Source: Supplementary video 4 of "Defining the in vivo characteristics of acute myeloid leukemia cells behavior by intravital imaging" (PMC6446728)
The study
The authors image leukemia cells in the calvarium bone marrow of living mice, comparing MLL-AF9 acute myeloid leukemia with Notch1-driven T-cell acute lymphoblastic leukemia (T-ALL), and test what chemotherapy and the CXCR4 antagonist AMD3100 do to them.

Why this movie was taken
It follows T-ALL in Flk1-GFP mice before and after AMD3100 (4 mg/kg, i.v.). First part: early 'seeding' disease, no chemotherapy; second part: cells surviving dexamethasone/vincristine/L-asparaginase. Red: T-ALL cells; green: Flk1-GFP+ endothelial cells; blue: Cy5-dextran inside vessels. The first blue frame is copied throughout to correct for bleaching, so blue carries no change over time. Maximum projections of 3D stacks, every 3 min, for 90 min before and to 180 min after the drug, shown at 10 frames/s. Text cards separate segments; printed clock in min. No scale known.

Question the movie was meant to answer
Does AMD3100 alter the number, position or movement of T-ALL cells relative to the vessels, at either stage?

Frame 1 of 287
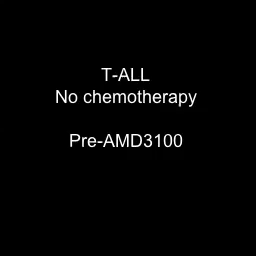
The system is calvarial bone marrow in a living mouse, where T-ALL cells driven by Notch1 are seeding a tissue threaded with blood vessels. Flk1-GFP (VEGFR2 promoter activity) marks the endothelial cells lining the vessels, many of them probably wide, thin-walled sinusoids, and Cy5-dextran marks the lumen as it was at the start, so it cannot report later leakage or flow changes. In other work, endothelial and perivascular stromal cells secrete CXCL12, which signals through the G-protein-coupled receptor CXCR4 on leukocytes and leukemia cells to activate integrins, steer migration and retain them in marrow. T-ALL cells are known to depend on CXCR4 for growth and to crawl actively through marrow.

AMD3100 blocks CXCL12 binding to CXCR4. If this axis holds T-ALL cells in place or drives their crawling, acute blockade should send cells into vessels, shift them relative to endothelium, or slow them within the 180 min recorded. If adhesion or other chemokines suffice, little should change.

The tissue is not yet visible: the card announces only T-ALL without chemotherapy, before AMD3100. The coming segment therefore gives the baseline, with CXCR4 signalling undisturbed by drug, against which cell number, position and motility must be judged.

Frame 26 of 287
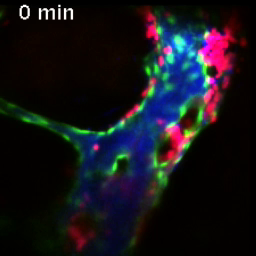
At baseline, with CXCR4 unblocked, T-ALL cells mostly occupy the marrow outside a wide vessel. They form a single-file row along one wall, a dense cluster and looser column beside the opposite wall, and a group in small tissue islands that Flk1-GFP+ endothelium rings and the dextran-filled lumen surrounds. The broad lumen suggests a large sinusoid or collecting venous sinus; the narrow branch joining it has almost no leukemia cells alongside. The dark areas beyond are probably bone, so a thin strip of marrow could by itself force cells to lie near endothelium, and proximity alone does not prove attraction to CXCL12.

The dense cluster could come from local division after seeding or from continued arrival; one time point cannot separate these. A few cells overlie the lumen, but in a projection they may sit above or below the vessel rather than in blood. Motility cannot yet be judged, since this is time zero.

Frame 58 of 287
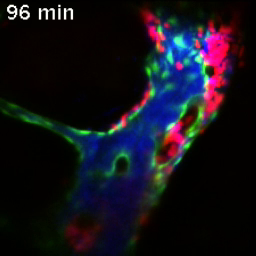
Before AMD3100, T-ALL cells are already motile while the population keeps its overall distribution and covers about the same area at 96 min as at 0 min. Cells in the file along one vessel wall shift and change spacing, some reaching closer to the branch. The looser column below the dense cluster thins by about a fifth near 60 min and then refills, and cells shift within and between the endothelium-ringed islands. Crawling in and out of the column could explain this, but division, entry from blood or focus changes remain possible. The Flk1-GFP+ endothelium barely moves, so this is not tissue drift; the cells are probably remodelling actin and crawling by brief integrin contacts.

Round, isolated cells over the upper lumen come and go, never more than about three at once. Freely flowing cells would probably cross too quickly to be recorded as round, so these may be held on the wall or crawling above or below the vessel; the projection cannot tell.

Such turnover without drug means a few cells vanishing later will not by itself show mobilisation. Whether CXCR4 drives this crawling is still untested.

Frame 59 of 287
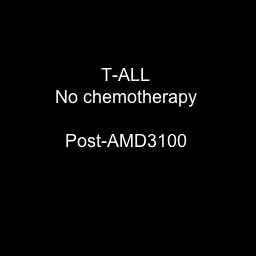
The mouse has now received AMD3100, so T-ALL cells should be losing their ability to sense CXCL12, but the card shows no tissue and no response can be read yet. AMD3100 is a small molecule that occupies CXCR4's transmembrane binding pocket. Given intravenously, it should leak readily through sinusoidal walls and reach perivascular cells within minutes; in other mouse work, it moves blood progenitors into circulation within about an hour, so the coming 180 min is long enough to catch a comparable release.

The last pre-drug view, at 96 min, sets the comparison: T-ALL cells still line one vessel wall, pack the opposite side and fill part of an endothelium-ringed island. If CXCR4 holds them, the file and cluster should thin. If integrins such as VLA-4 on VCAM-1, or simple confinement, are enough, they should stay and perhaps keep crawling. The length of the gap around injection is unknown, so differences at restart may include ordinary crawling.

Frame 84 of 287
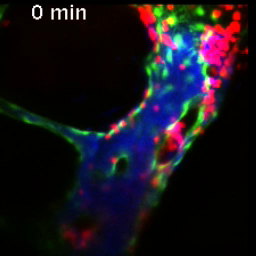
At the start of the post-drug recording, T-ALL cells still occupy the niches they held before AMD3100. They line the vessel wall up to the branch, pack densely beside the opposite wall with a column below, and fill part of an endothelium-ringed island. The Flk1-GFP+ vessel outline is intact, so the same tissue is being followed, and there is no sign of immediate wholesale release. At the far upper end of the vessel many more T-ALL cells are visible than at 96 min, but Flk1-GFP+ cells appear there at the same moment, so the recording now captures tissue it missed before; this is not an influx, and only the rest of the vessel can be compared with baseline.

This is weak evidence about CXCR4, because the clock has restarted and the delay since injection is unknown. Losing CXCL12 signalling could lower integrin affinity within minutes, but cells would still have to detach, crawl and squeeze through endothelium to leave. Retention now may mean that adhesion such as VLA-4 to VCAM-1 is enough, or that too little time has passed.

Only a few isolated cells overlie the lumen, much as before the drug. Much of the cluster also overlaps the dextran, but in a projection this may be marrow cells stacked above or below the vessel, not entry into blood.

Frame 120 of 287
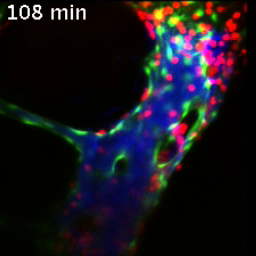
After AMD3100, T-ALL cells leave their packed positions and spread over the vessel, a change well beyond the baseline turnover. A first few gather over the upper lumen at 18 to 30 min, while the file along the opposite wall briefly thickens and the cluster stays compact. From about 54 min the cluster breaks up: by 108 min it covers about 70% of its starting area, the islands a little over half and the column less than half, and the file has fallen below its starting level. Over the same time the cells overlying the upper lumen rise to eight or nine, against three at most before the drug. The Flk1-GFP+ endothelium keeps its shape, so vessel collapse or tissue drift does not explain this.

Blocked CXCL12 signalling probably lowers integrin affinity, letting cells round up and detach; the delay suggests that the early retention partly reflected too little time. Many cells remain, including some in the endothelium-ringed islands, so CXCR4 is not their only anchor.

The rise over the lumen fits mobilisation, with cells entering the vessel and pausing on its inner wall, but crawling above or below it would look the same. There is no vehicle control for prolonged imaging; in untreated AML given the same drug and imaging in another movie of this study, leukemia cover does not fall, so imaging alone is a less likely cause.

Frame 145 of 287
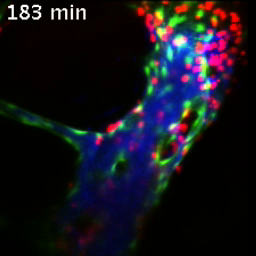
After AMD3100, the loosened T-ALL cells stay dispersed and mobile, and the packed niches do not rebuild. From 108 to 183 min the cluster keeps shrinking to about 60% of its starting area and separates into individual cells, the column stays below half and the islands near 60%. Usually seven to ten cells still overlie the upper lumen, a sustained level several times baseline. Cells gather at the opposite wall in short bouts, near 120, 153 and 183 min, and reach the branch junction, but the file never regains its size at the start of this recording. The dim group below the islands has largely gone.

A steady number over the lumen does not argue against mobilisation, because cells carried away in blood would be replaced by others arriving. Some of these cells are elongated, which fits crawling on the vessel wall or just above or below it. Loss of area could also reflect cells leaving a stacked cluster, death or dimming at depth. In another movie of this study, the authors label cell death in an untreated T-ALL cluster that shrinks after AMD3100; death cannot be told apart here.

Many cells still move and touch endothelium, probably through integrins, other chemokines or confinement, so the drug loosens and probably thins the population without emptying the marrow.

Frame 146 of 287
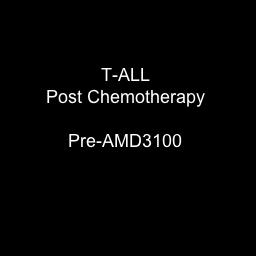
The system now changes to T-ALL that has survived chemotherapy, with CXCR4 not yet blocked. The card shows no tissue, so nothing can be read about the survivors, and this is probably another mouse and marrow site.

Dexamethasone acts through the glucocorticoid receptor to induce pro-apoptotic BIM, vincristine disrupts the mitotic spindle, and L-asparaginase starves lymphoblasts of asparagine. Survivors may resist through their own mutations or slow cycling, or because the niche protects them with CXCL12, IL-7 or VCAM-1 contacts. In other intravital work, surviving T-ALL cells were scattered through marrow and moved faster than untreated cells, which argues against one fixed sheltering niche.

If CXCR4 anchors survivors, they should sit stably near endothelium now and disperse after AMD3100. If they already crawl freely, the drug may change little. Chemotherapy can also damage sinusoids and open space by killing marrow cells, so differences from the untreated segment need not reflect CXCR4.

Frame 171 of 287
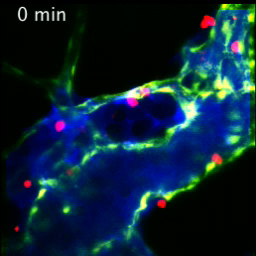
Chemotherapy-surviving T-ALL cells are sparse here: about ten sit singly or in twos, with nothing like the files and packed cluster of the untreated segment. That fits heavy killing by the drugs, but this is a different site, probably another mouse, so the counts are not a direct before-and-after.

Several survivors touch or lie close to Flk1-GFP+ endothelium, along both walls of the wide vessel and at the edge of the endothelium-ringed island; others lie apart from any clear wall. They therefore share no single niche, although so much vessel makes some contact likely by chance. The smallest red specks could be fragments of dying cells or cells only partly in the stack.

Inside the island, dextran outlines large round unlabelled bodies, probably adipocytes or other big marrow cells bathed in leaked dextran. Chemotherapy-damaged sinusoids could leak this way, but normal ones are leaky too.

Being few and separate, these cells can be followed individually; their motility is still unknown at time zero.

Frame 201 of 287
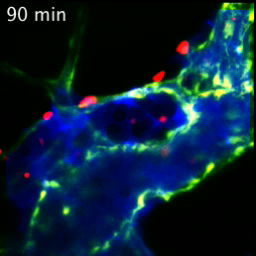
Before AMD3100, the chemotherapy survivors roam rather than hold fixed niches: over 90 min nearly all change place, while roughly ten remain in view. Cells outside the upper vessel string out and elongate along its wall, and by 90 min elongated cells also lie along the island's outer edge and near the branch. This fits amoeboid crawling, with actin protrusion and contraction using the vessel surface or a thin gap as a track. Others shift among the stationary round bodies in the island, while one small cell at the far side hardly moves.

Of the two cells at the lower wall, one drops out of view by about 42 min and the other crawls away from the outside of the wall from about 30 min, so endothelial contact seems temporary. No bright cell crosses over the wide open lumen in these 90 min; the survivors keep to the walls, the island and the marrow beside the branch.

This weakens stable CXCR4 anchoring, but CXCL12 could still stimulate crawling. Because cells travel just outside the wall, the adjoining dark area must include some soft tissue, not only bone. Turnover at the edges means single losses after drug will prove little.

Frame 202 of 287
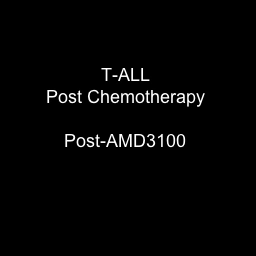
The surviving T-ALL cells have now been exposed to AMD3100, but the card shows no tissue, so no response can be read yet.

The last view before the drug, at 90 min, gives the comparison. Four larger cells lie along or just outside the upper vessel wall, some of them elongated, two small ones sit among the round bodies in the endothelium-ringed island, and a few others are scattered. Because these cells were already changing places, loss of anchoring would be hard to recognise here. A more telling effect would be on crawling: if CXCL12 drives it through CXCR4, Gi and Rac, blocked cells should round up and slow. If they keep elongating and moving, other chemokines or intrinsic actomyosin contractility probably suffice.

In other work, glucocorticoids raise CXCR4 on T cells, so dexamethasone could have made survivors more dependent on this axis, though this movie cannot show receptor levels. With about ten cells, only a large, sustained change would be convincing.

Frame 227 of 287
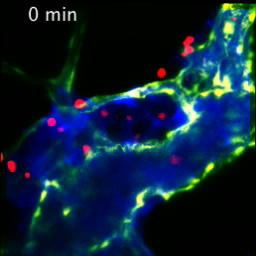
At the first view after AMD3100, the surviving T-ALL cells are still in the marrow, with no sign of abrupt release. Roughly a dozen are visible, at least as many as before the drug. A touching group sits against the upper vessel wall and a single cell lies just outside it. Others lie near the branch and along the island's edge, and several small, dim ones, probably deeper or partly out of the stack, sit among the round bodies inside. The Flk1-GFP+ vessels keep their layout, so this is the same site.

Most single cells look compact, whereas a few were elongated at 90 min, but a cell in the touching group has an irregular, protruding outline. Loss of CXCR4-driven Rac activity could reduce polarity, but crawling lymphocytes also round up when they pause or turn, and with so few cells one time point cannot show slowing or lost polarity. The rearrangement is no larger than the earlier roaming could produce over an unknown gap. One dim cell overlies the lumen, but the projection cannot show whether it is in blood.

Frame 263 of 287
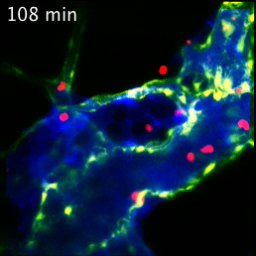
After AMD3100, surviving T-ALL cells keep crawling, and from about 72 min bright cells move over the wide vessel lumen, where none had been in the 90 min before the drug. Up to three are there at once; they enter view from the far side or near the island's edge, advance about a cell diameter per 3 min, and several reach the lower wall. This is too slow for free flow and fits cells that have entered the vessel and crawl or roll on its inner wall, as CXCR4-blocked cells leaving marrow might; crawling above or below the vessel would look the same.

At the upper wall the group splits. One cell crawls past its single neighbour by 18 min and lies flattened on the wall by 24 min. Another stays in place and shrinks steadily to less than a fifth of its size by 108 min, probably dying or sinking out of the stack. The neighbour hardly advances but repeatedly elongates and touches the wall between 48 and 105 min, then rounds again, so the compact shapes at 0 min probably reflect pausing. Cells beyond the branch largely disappear, cells rearrange inside the island, and another within the branch at 90 min lies closer to the wide vessel by 108 min.

Motility evidently does not require full CXCR4 signalling, if blockade is effective; integrins, other chemokines or intrinsic actomyosin contractility probably sustain it.

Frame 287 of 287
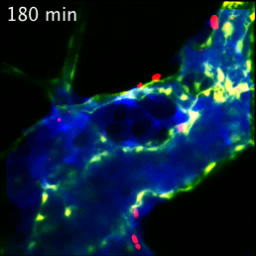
Late after AMD3100, the surviving T-ALL cells are fewer but still crawl along and over the vessel. One cell moves across the wide lumen from about 111 min and reaches the lower wall by about 135 min; another leaves that wall at about 144 min and moves along the lumen until it passes out of view soon after 165 min. Neither flows freely; crawling on the vessel's inner wall fits, and so does crawling above or below it.

Near the branch, a round cell that has hardly moved lengthens at 126 min and is replaced by 129 min by two bodies, each at most half its size. These stay in place and shrink until, at 180 min, one is gone and the other is a faint speck. This fits fragmentation of a dying cell better than division, whose daughters should grow or crawl. The shrinking remnant at the upper wall also vanishes by about 132 min. Whether CXCR4 blockade, earlier chemotherapy or imaging killed them cannot be told.

The cell outside the upper vessel reaches the Flk1-GFP+ wall by 129 min and stays against it, joined by a smaller one. At 180 min three cells lie along the lower wall and its continuation, two of them in a line as if following a track.

Seven or eight objects remain, some of them specks, and leukemia cells cover about half the area they did just after the drug, less than at any time in the pre-drug recording. Survivors are therefore not arrested, but they seem thinned, by exit, death or movement out of view.

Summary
T-ALL cells share calvarial marrow with wide, probably sinusoidal vessels lined by Flk1-GFP+ endothelium, and at both stages they crawl and exchange perivascular positions before any drug. CXCL12 from vascular endothelium, acting through CXCR4, is known to support and retain T-ALL cells (PMC4671917); AMD3100 blocks the receptor. In untreated seeding disease, cells line one wall, pack beside the opposite wall and occupy endothelium-ringed islands, with at most about three over the upper lumen. After AMD3100 the cluster stays compact to about 48 min, then loosens; by 183 min it covers about 60% of its starting area, the column less than half, and usually seven to ten cells overlie the upper lumen from about 102 min. The wall file regathers only in short bouts. Chemotherapy survivors are sparse, roughly ten, and roam along walls and island edges, none over the wide lumen, for 90 min before the drug. From about 72 min after it, bright cells crawl over that lumen until about 165 min, one cell fragments, another shrinks away, and leukemia cover halves by 180 min. The endothelium keeps its layout throughout each segment, so cells moved, not tissue.

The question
For position, yes; for number, probably; for movement, no clear effect. Position: more cells lie over the vessel after the drug at both stages (frames 102–145 against 26–58; frames 251–282 against 171–201), after a delay of about an hour, and the untreated cluster does not rebuild. This fits mobilisation, which is also the title theme of the probable source video, but the projection cannot prove that cells are inside the vessel. Number: leukemia cover falls about a fifth over the untreated post-drug recording and by half in survivors, below anything seen before the drug. Exit, death, unstacking and movement out of view all contribute possibly. Movement: survivors step about 0.2–0.6 cell diameters per 3 min in half-hour windows before the drug and 0.2–0.5 after, so no arrest is seen; untreated cells were too crowded to track. Without a vehicle control or blood counts, AMD3100 cannot be proved to be the cause. In untreated AML given the same drug and imaging, cover does not fall, which makes imaging alone less likely.

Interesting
First, both stages respond only after about an hour, although AMD3100 mobilises progenitors within minutes to hours (PMC4947283). Cells may first lose adhesion and then need time to crawl to and through endothelium. I am fairly sure of the delay and unsure of the cause; vehicle injection, depth-resolved tracking and timed blood counts of leukemia cells would test it.

Second, a survivor near the branch splits at 129 min into two small bodies that shrink in place, while a wall cell shrinks steadily over two hours. This could be apoptosis after lost CXCR4 survival signals, or delayed chemotherapy killing; another movie of this study labels cell death in T-ALL clusters after AMD3100. Confidence in death is moderate and in its cause low; a caspase reporter with vehicle controls would separate these.

Third, large round unlabelled bodies fill the island in the survivor site, with T-ALL cells moving among them. They could be adipocytes, which in other work push ALL cells toward quiescence and chemoresistance (PMC8448863), or other large marrow cells. Confidence in adipocytes is moderate to low; a lipid dye or adiponectin reporter would identify them, and contact times could be compared with random positions.

